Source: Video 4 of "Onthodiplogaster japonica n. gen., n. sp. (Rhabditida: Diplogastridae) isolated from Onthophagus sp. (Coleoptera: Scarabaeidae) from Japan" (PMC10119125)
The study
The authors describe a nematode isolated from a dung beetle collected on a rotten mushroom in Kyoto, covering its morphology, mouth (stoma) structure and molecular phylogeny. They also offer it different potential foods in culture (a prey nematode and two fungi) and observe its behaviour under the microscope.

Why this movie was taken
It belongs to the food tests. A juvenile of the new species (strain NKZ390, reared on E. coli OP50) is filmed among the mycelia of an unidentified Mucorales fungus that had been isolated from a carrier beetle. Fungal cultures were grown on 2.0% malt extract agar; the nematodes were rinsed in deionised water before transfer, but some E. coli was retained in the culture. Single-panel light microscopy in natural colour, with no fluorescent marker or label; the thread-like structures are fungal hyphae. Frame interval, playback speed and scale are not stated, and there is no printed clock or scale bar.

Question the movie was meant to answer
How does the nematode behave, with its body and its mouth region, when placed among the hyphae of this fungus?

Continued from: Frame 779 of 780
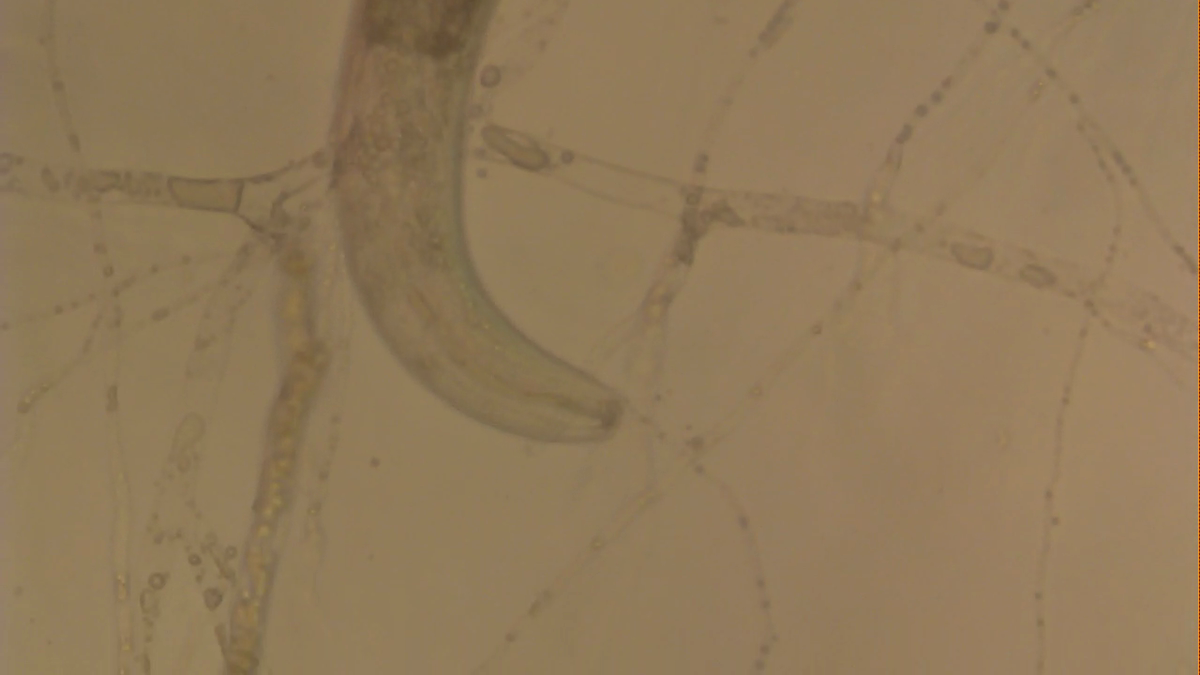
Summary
The juvenile searches the mycelium by cycling between head sweeps, forward crawling and whole-body reversals. Alternating contraction of opposing body-wall muscles probably bends the neck and drives the body, while the lips probably sample by touch and chemistry. It first probed a hyphal junction, lingering there in frames 115–148, when a pale gap appeared in the mouth (about 119–133), then backed out from about 246. In 337–353 its lips turned a refractile body and shifted it off a hypha without swallowing it. A second long reversal, mostly after 415, brought the mouth beside a broad, droplet-filled hypha by 459. A wide neck sweep followed (471–487), and forward crawling resumed by 531–563 toward a second broad hypha. The lips crossed this one in about 575–605 and rested at a thin beaded hypha in 649–672. Rapid withdrawal (672–682), a second crossing (705–725) and further backing (727–740 and 757–779) followed. The hyphae stayed continuous wherever they could be seen again, but the contents of the second broad hypha were rearranged and thinned beside its junction after each crossing (compare 573, 685 and 741).

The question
The movie answers this partly. Body behaviour is clear: the juvenile crawls, sweeps its head, reverses and turns among the hyphae, lingering briefly and then leaving (115–148, 246–295, 404–459, 649–682, 757–779). The mouth region probably touches several hyphae and clearly displaces one body (337–353). Two observations fit feeding attempts. The stoma seems to open once at the junction (119–133) while nearby droplets keep the same focus, although a slight head roll could look similar. The broad hypha's granules and refractile bodies change only near where the lips and neck crossed (575–605 and 705–725). Pressure from the worm could also cause that. I see no piercing, repeated tooth stroke, pumping cycle or passage of food along the gut. The authors' caption reads the clip as occasional feeding behaviour by an active animal that is possibly seeking better food; the search is evident here, and the feeding is plausible but not proven.

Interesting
1. The reversal, neck sweep and new heading (404–563), then repeated returns to one hypha, resemble local search. I am confident of the sequence, but not that fungal cues drive it. Track worms with live hyphae, heat-killed hyphae, inert threads and no *E. coli*, and compare reversal rates and dwell times.

2. The second broad hypha has a pale segment and what are probably cross-walls (563, 779). The pale segment was there before the first crossing, so the worm did not empty it on film; it may have been walled off with age or injury. On the droplet-filled side, an oval body moved about a fifth of a body width toward the junction and nearby granules thinned between 573 and 685, then the clump changed shape by 729, while side-branch droplets did not change. I am confident of the change, but not whether suction or pressure caused it. Load hyphae with a fluorescent cytoplasmic dye and look for it in the worm's gut, and press hyphae with an inert probe as a control.

3. Large droplets near a pale oval in the trunk shift against it: a small cluster slides headward over the oval (697–721), and a larger droplet lags as the oval moves tailward (755–771). Droplets that move this freely are probably in a fluid space or in gut tissue that slides past the oval, which may be the gonad primordium. If they are fat, the juvenile was probably well fed, perhaps on bacteria. Confidence is low to moderate. Use Oil Red O, DAPI and DIC, comparing starved, *E. coli*-fed and fungus-only juveniles.

